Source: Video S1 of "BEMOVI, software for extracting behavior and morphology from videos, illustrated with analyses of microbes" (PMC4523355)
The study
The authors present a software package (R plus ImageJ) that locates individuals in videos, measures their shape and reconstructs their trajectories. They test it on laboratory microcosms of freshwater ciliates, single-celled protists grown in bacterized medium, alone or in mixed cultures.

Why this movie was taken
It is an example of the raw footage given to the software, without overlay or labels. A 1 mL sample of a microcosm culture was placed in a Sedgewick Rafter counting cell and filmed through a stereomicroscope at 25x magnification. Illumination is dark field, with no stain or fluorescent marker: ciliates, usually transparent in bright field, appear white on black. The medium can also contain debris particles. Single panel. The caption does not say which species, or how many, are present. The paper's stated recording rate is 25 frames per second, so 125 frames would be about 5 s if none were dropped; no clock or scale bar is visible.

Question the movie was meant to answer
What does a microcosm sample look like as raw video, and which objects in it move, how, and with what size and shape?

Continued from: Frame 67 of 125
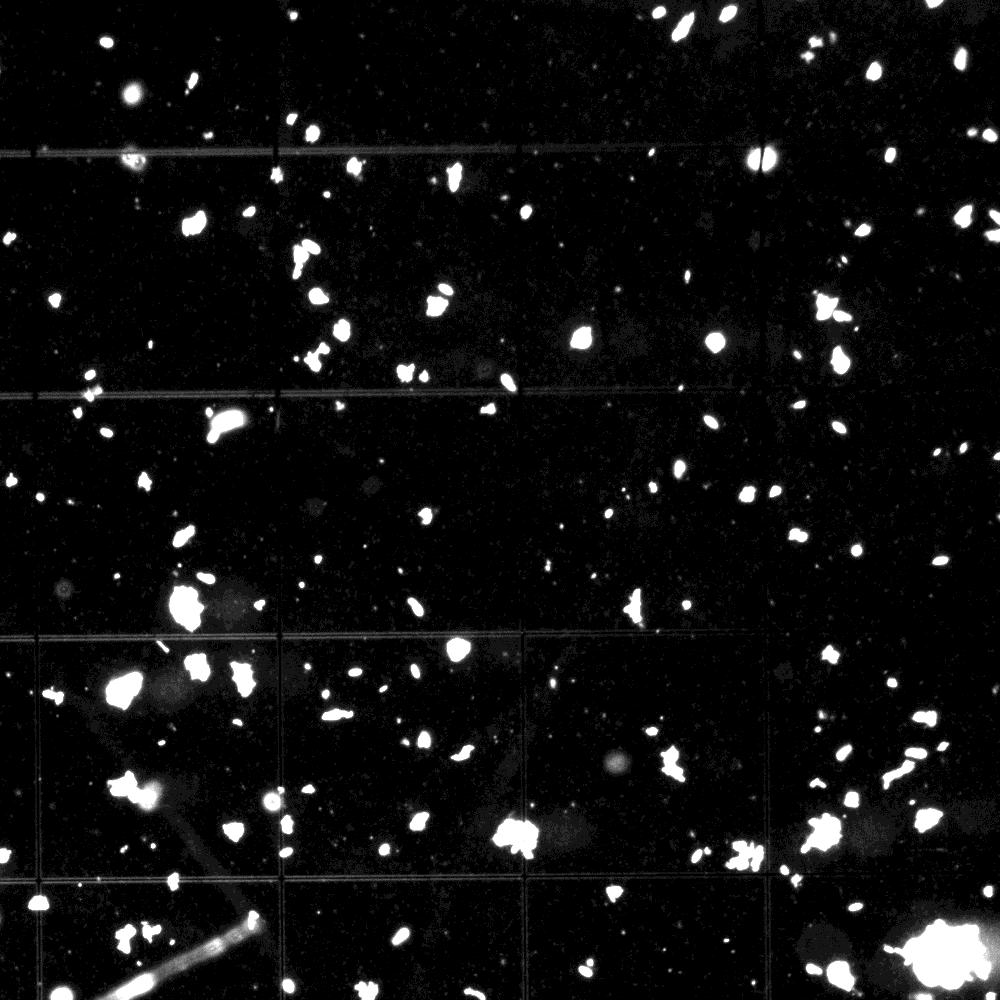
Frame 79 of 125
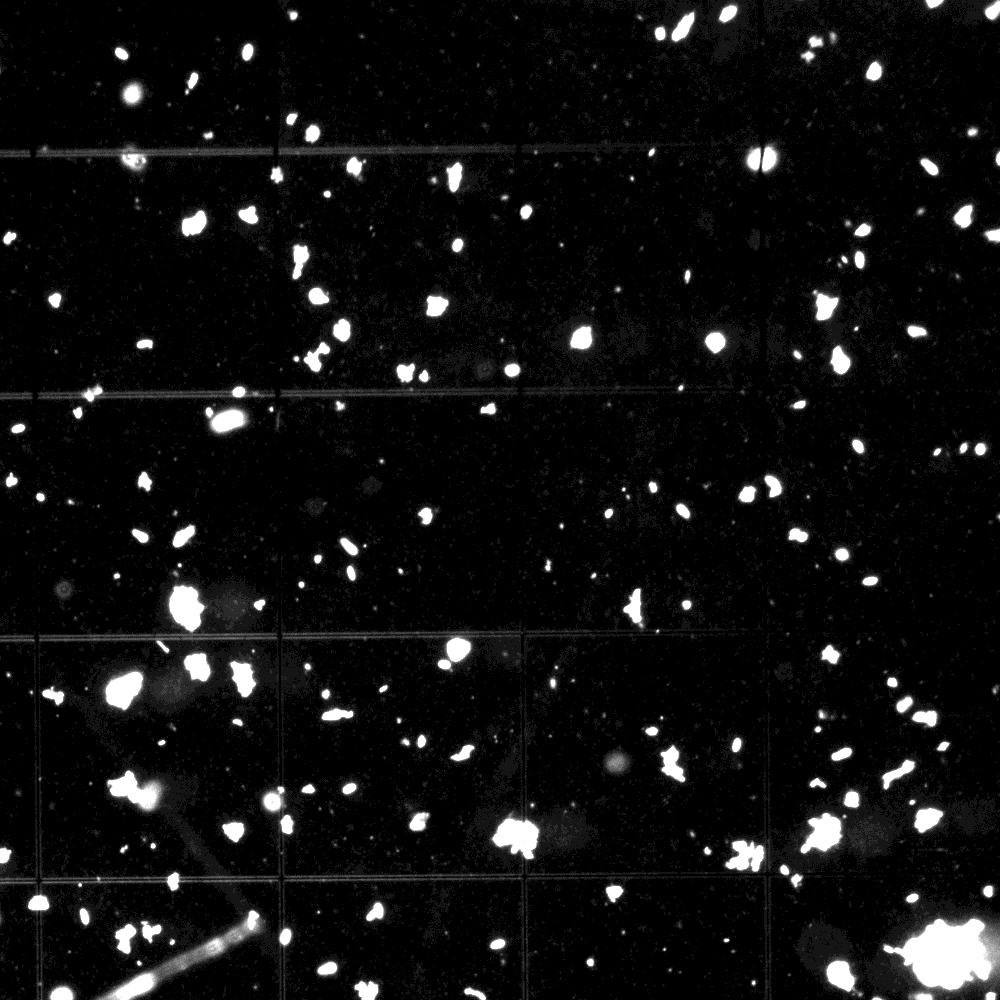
Most swimming ciliates keep thrusting forward on alternately bending paths. Near the middle of the lower half, a ciliate heads mostly upward, swings about 30° to its left, then swings back, its long axis turning with it, and others weave similarly. A helix seen from the side makes such bends. If the grid is 1 mm and the rate 25 frames per second, this cell averages about 1 mm/s and closes on a neighbour ahead, at 0.8 mm/s. A speed difference explains that without pursuit.

In the upper left, the cell that reversed earlier does so again, more plainly. It stops, backs up for about 0.16 s at 0.3–0.45 mm/s while at its most elongated, so tilt through depth cannot explain it, then swings round and leaves on a new heading. Short backing followed by a pivot is how calcium-driven avoiding reactions look in Paramecium, where spontaneous backing lasts about 0.16 s (PMC9946239). Near the middle of the upper half, a larger cell instead rotates almost a full turn on the spot with little backing.

Two ciliates converge on the large round body: one overlaps it and can no longer be told apart; the other reaches its edge without slowing. In the left half, the slower ciliate seen at the compact oval's edge probably crossed it, since a cell now lies just beyond and the oval has not moved.

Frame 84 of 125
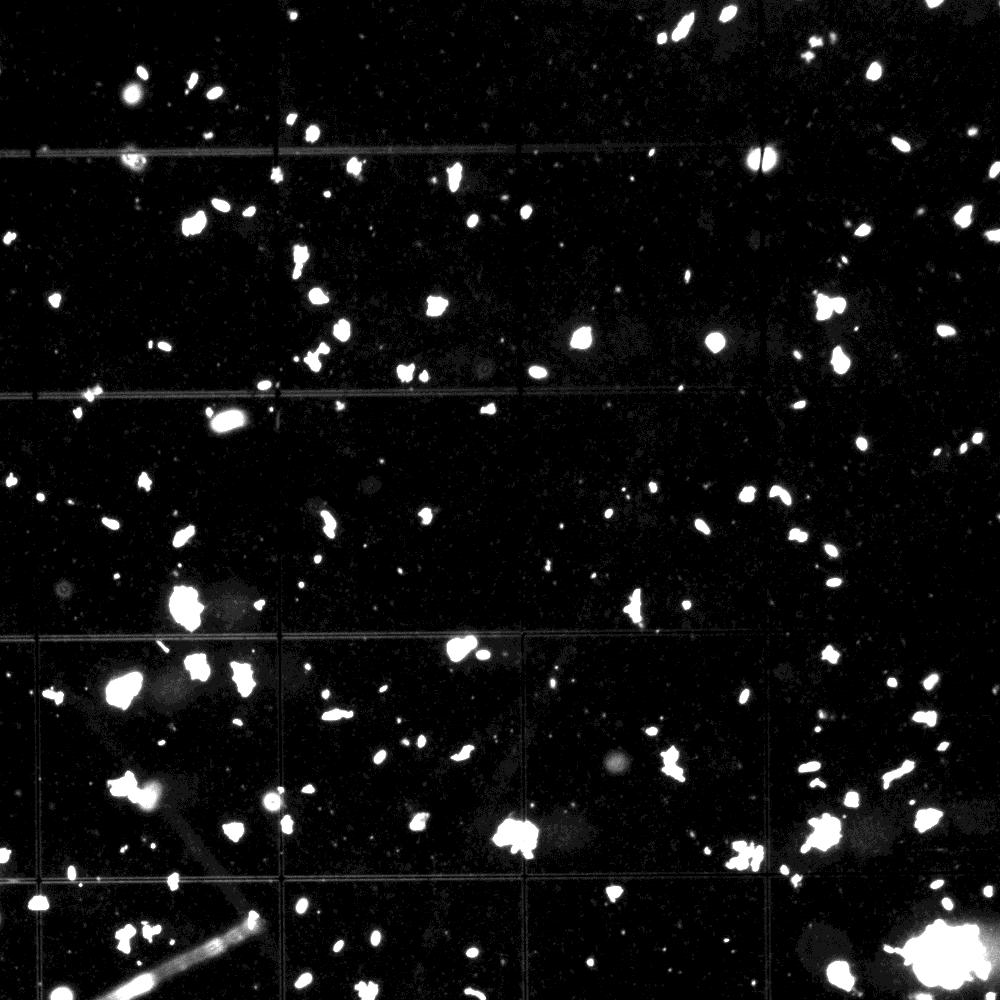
The ciliates keep swimming through their overlaps, and the large round body shows no sign of holding them. One cell is now clear of its far side and another outline projects beside it, so the two that converged there have probably crossed without attaching.

The faster cell in the lower middle has caught its neighbour. Their joined outline still advances, so neither has stopped, but touching and overlapping at different depths look alike.

Near the bottom edge, what looked like one irregular particle separates into two ciliates on different headings, at roughly 1 and 0.5 mm/s if the grid is 1 mm and the rate 25 frames per second. A jagged outline can therefore hide overlapping swimmers.

On the right, a slow ciliate changes from rounded to elongated while drifting at only 0.2 mm/s, probably tilting into the viewing plane. A neighbour passes about a body length away at a steady 0.7 mm/s, with no visible response.

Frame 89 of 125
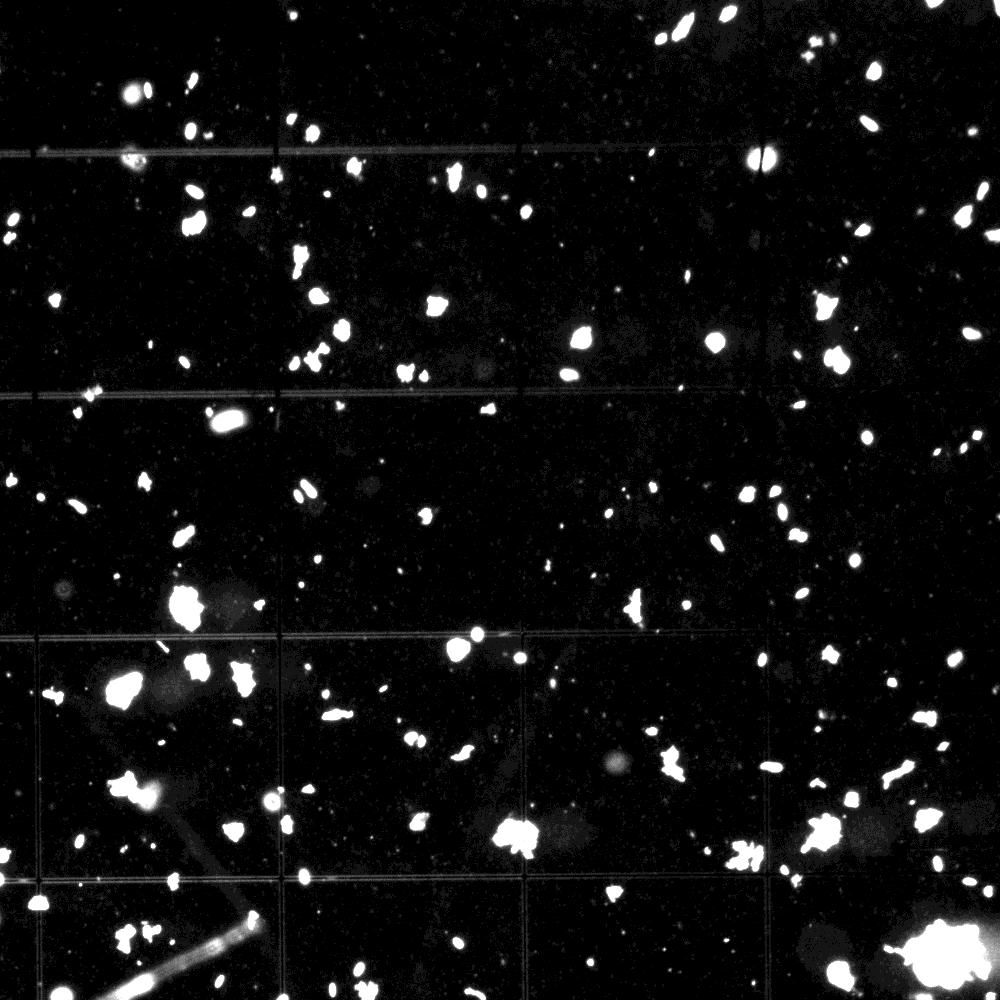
The ciliates mostly keep beating forward, but on the right one now swims backward. The slow cell seen there, which had crept toward the upper left, retreats tail first for about 0.16 s at up to 0.7 mm/s, covering roughly one body length along its own elongated axis, then swings round and sets off to the right. Its outline stays oval while it backs, so a turn through depth does not explain this; brief ciliary reversal, as in an avoiding reaction, fits. A neighbour passed within about a body length just before, but the timing of one event cannot show a response.

Another cell lingers beside the large round body. If the grid is 1 mm and the rate 25 frames per second, the cell already clear swims on at about 0.8 mm/s, while the second emerges from the body's edge at roughly 0.2 mm/s, with a rounded outline. Contact may be slowing it, so the earlier view that both crossed freely was too firm. A tilt through depth would give the same slow progress and foreshortened shape.

In the lower middle, the faster ciliate and the neighbour it caught now show as two cells side by side on the same heading, at about 0.8 mm/s. Their overlap neither stopped nor deflected them, which supports independent swimming. Toward the right, a ciliate leaves one clump and reaches another at about 1 mm/s without pausing, with no sign of feeding.

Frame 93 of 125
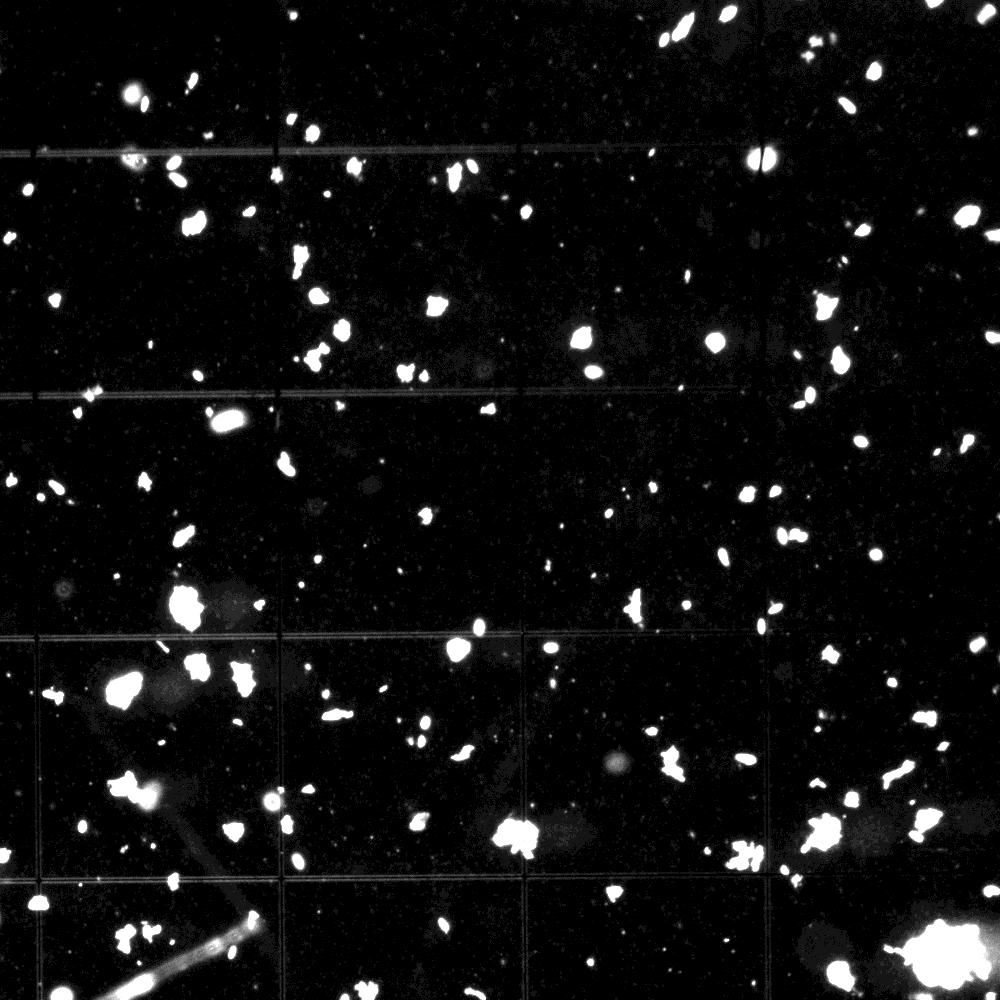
The ciliates keep making steady headway even when converging. In the upper left, two close to about one body length, at roughly 0.9 and 0.5 mm/s if the grid is 1 mm and the rate 25 frames per second. Right of centre, two more nearly meet at about 0.8–0.9 mm/s. Neither pair has visibly reversed yet, but both encounters are unfinished.

Left of centre, two neighbouring swimmers merge into one outline that keeps advancing at about 0.8 mm/s. Overlap on a shared heading is enough to explain this; conjugation, in which mating ciliates stay joined, would require lasting attachment.

The cell beside the large round body still creeps at about 0.2 mm/s, but its outline lengthens slightly along its path. It may be tilting into the viewing plane, though its slowness leaves weak ciliary thrust or contact possible. Farther right, a ciliate leaves a clump at nearly 1 mm/s and reaches a small particle without pausing, again showing no feeding.

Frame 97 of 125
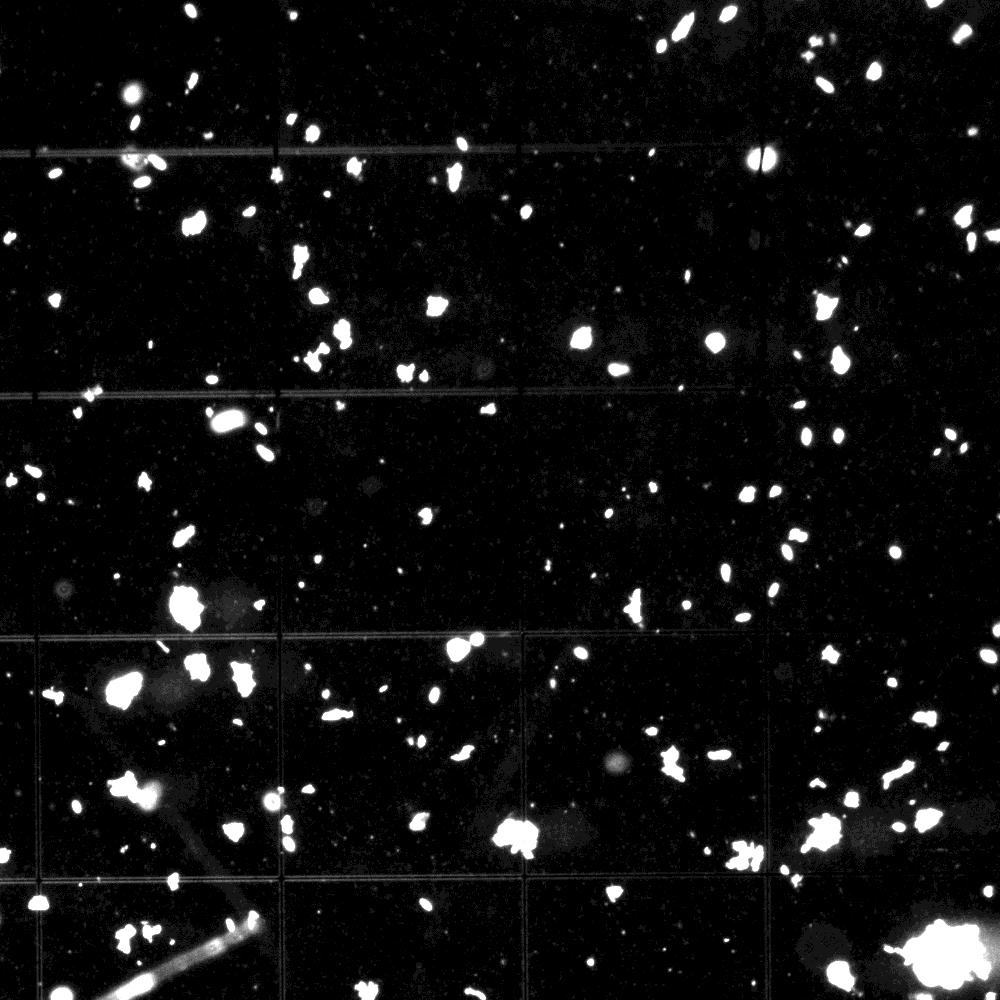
The ciliates pass through both unfinished encounters without visible reversal. In the upper left, the two cells exchange sides and separate, each keeping its slanted body axis; right of centre, two overlap briefly and emerge on opposite sides. If the grid is 1 mm and the rate 25 frames per second, all four average roughly 0.6–1 mm/s, so sustained forward beating and crossing at different depths fit better than a rebound.

The merged swimmers left of centre come apart, the leading cell faster, near 1 mm/s against 0.6 mm/s. They were probably only overlapping, which weakens the case for conjugation.

The cell at the large round body behaves differently. It had been creeping away along its upright long axis; now it retraces that path at up to 0.4 mm/s, the axis at first still close to upright, before the outline rounds beside the body. Its earlier travel marks its front, so it is probably backing up, with a brief ciliary reversal, and then pivoting. Creeping over the surface or turning through depth remain possible, and what set it off is not visible.

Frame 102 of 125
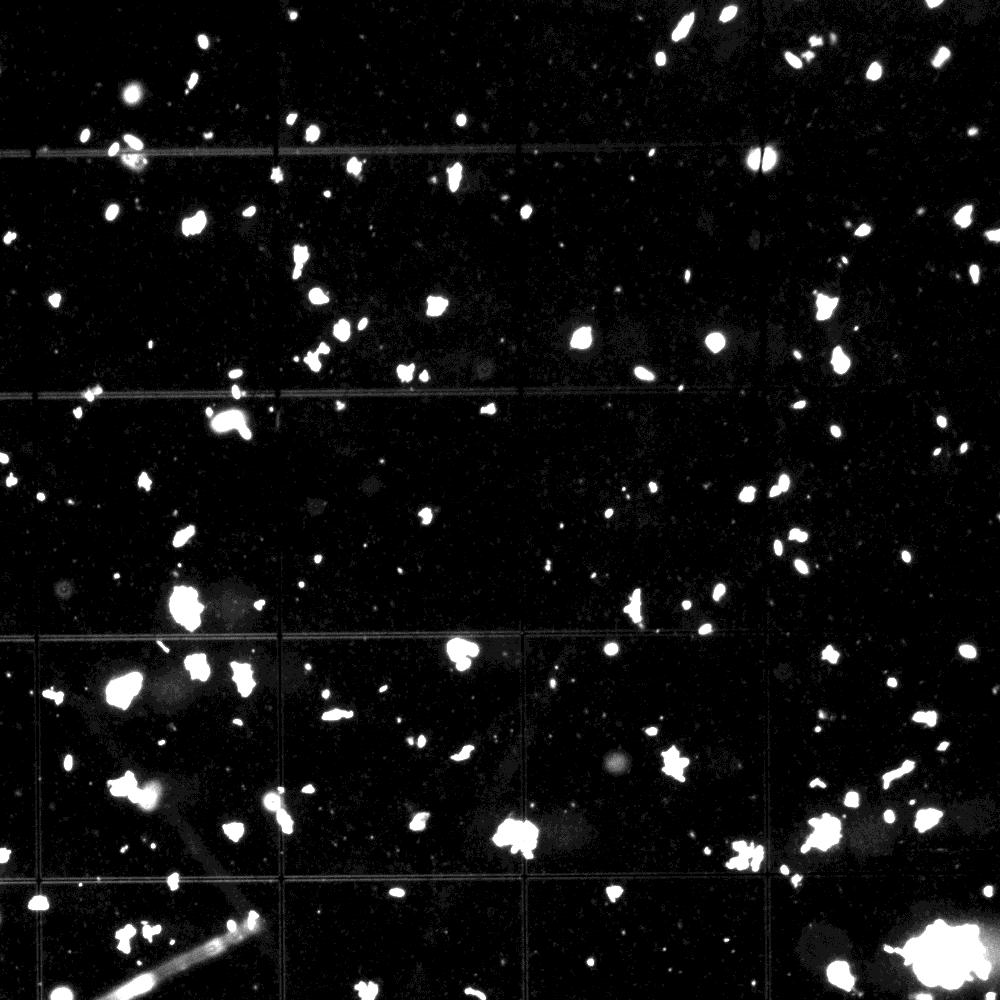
The ciliates mostly keep beating forward, but right of centre one makes almost no headway: about 0.1 mm/s if the grid is 1 mm and the rate 25 frames per second. Its outline rounds, then tilts, while a neighbour starting two body lengths away swims off at 1.1 mm/s. Turning through depth would explain both changes; a brief drop in thrust is possible.

Below them, two ciliates pass on nearly opposite headings about one body length apart, at roughly 0.9 and 0.4 mm/s. The faster bends about 30° away without pausing. Flow from its neighbour could steer it, but so could an ordinary helical path.

The cell at the large round body continues along its side at about 0.3 mm/s and now overlaps it. Its prolonged stay strengthens the case for contact behaviour, though not for feeding. By contrast, in the left half, one ciliate appears to cross a compact oval at about 0.9 mm/s while another reaches its edge.

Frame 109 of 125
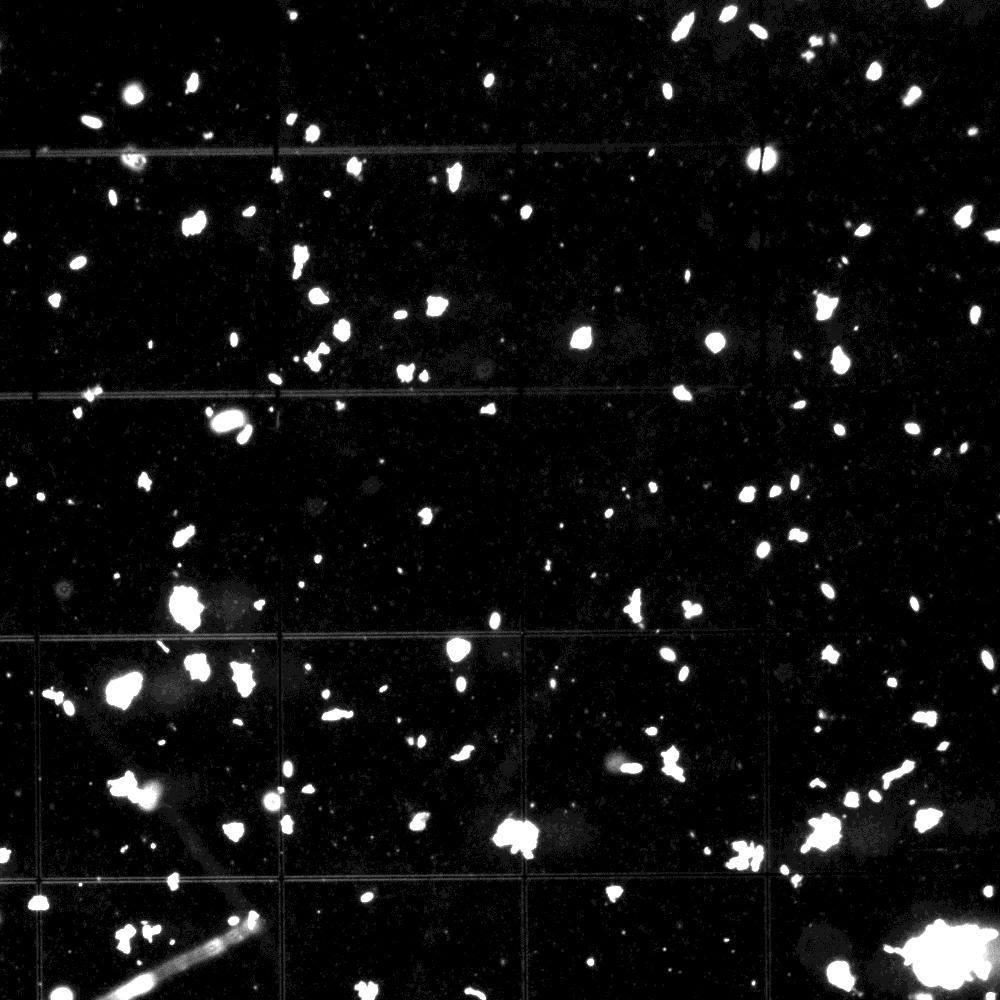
The ciliates again keep their thrust through a close encounter. Right of centre, two cells on nearly opposite headings meet, briefly share one long outline, then separate. If the grid is 1 mm and the rate 25 frames per second, both hold about 1 mm/s. The plumper and slimmer outlines exchange sides, so passage at different depths fits better than two cells colliding and reversing.

The large round body regains a smooth outline as one ciliate swims away above it and another emerges below. The lower one is probably the cell that lingered, since it was already moving down that side, while a newcomer entered from below heading up. It was therefore not permanently attached.

In the left half, the larger ciliate that reached the compact oval does not cross it. It overlaps the edge for about 0.25 s, then an elongated cell, probably the same one, slips out on the side it came from, its axis swung round. A turn-back at contact or a pivot at another depth both fit, and no feeding is visible.

Near the right edge, a ciliate drifts at only 0.3 mm/s while its outline swings from sideways to upright, probably turning through depth. Elsewhere, one leaves a clump at about 0.85 mm/s and reaches the blurred disc without pausing.

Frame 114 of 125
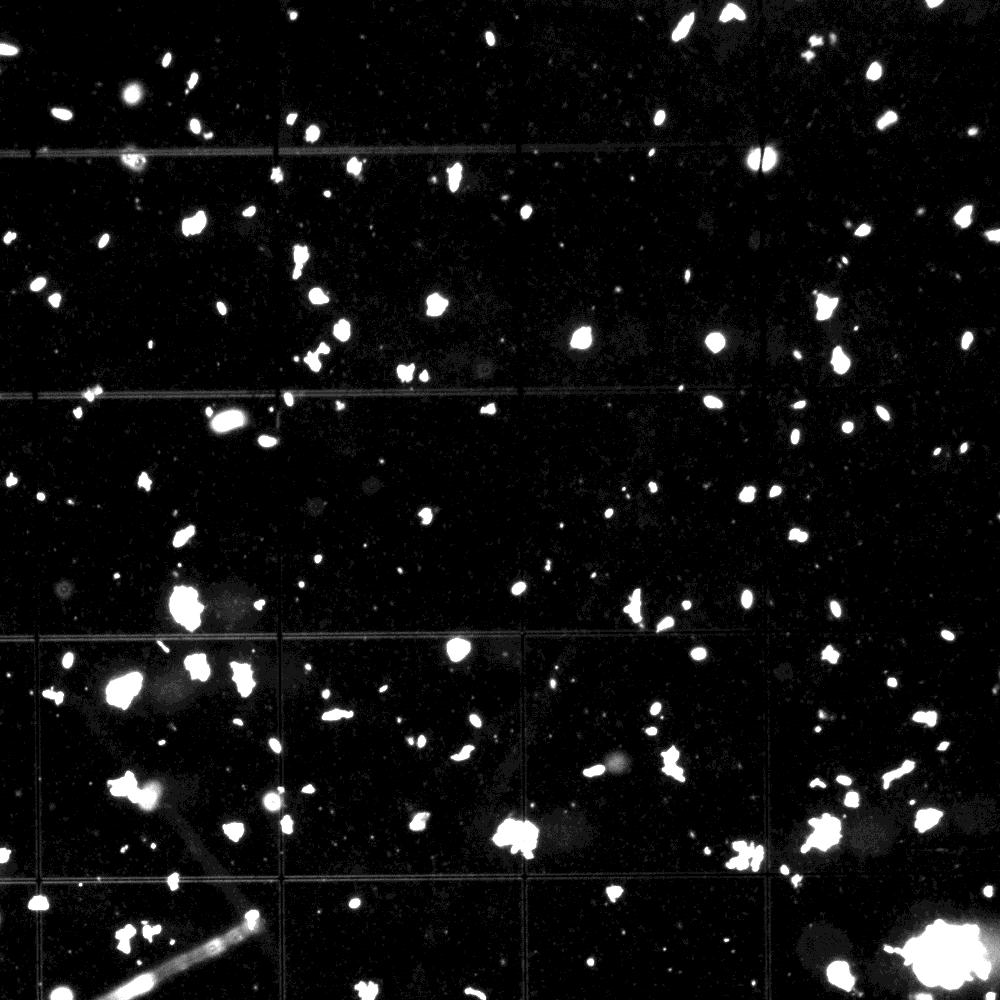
The two ciliates at the large round body both leave it at about 0.8 mm/s if the grid is 1 mm and the rate 25 frames per second. The one that lingered, probably the lower, has regained ordinary thrust in the viewing plane, so its delay was temporary. Brief contact, with backing and a pivot, or turning through depth could explain it, but lasting attachment cannot.

A comparable turn ends in the left half. The ciliate that slipped out of the compact oval's edge swings its long axis from nearly upright to sideways, then leaves to the right at roughly 0.5–0.7 mm/s, although it had arrived heading the other way. It does not back up during this swing. Uneven ciliary beating could pivot it, as in the last phase of an avoiding reaction, but so could tilting through depth.

Elsewhere, ciliary thrust looks steady. One cell crosses the blurred disc at about 0.75 mm/s, leaving the disc in place. Another slips out of a three-lobed outline, revealing a smaller stationary particle. Neither shows feeding. Right of centre, two close neighbours separate at about 0.65 and 0.95 mm/s without reversal, while farther right a rounded ciliate drifts at only 0.2 mm/s, probably tilted through depth.

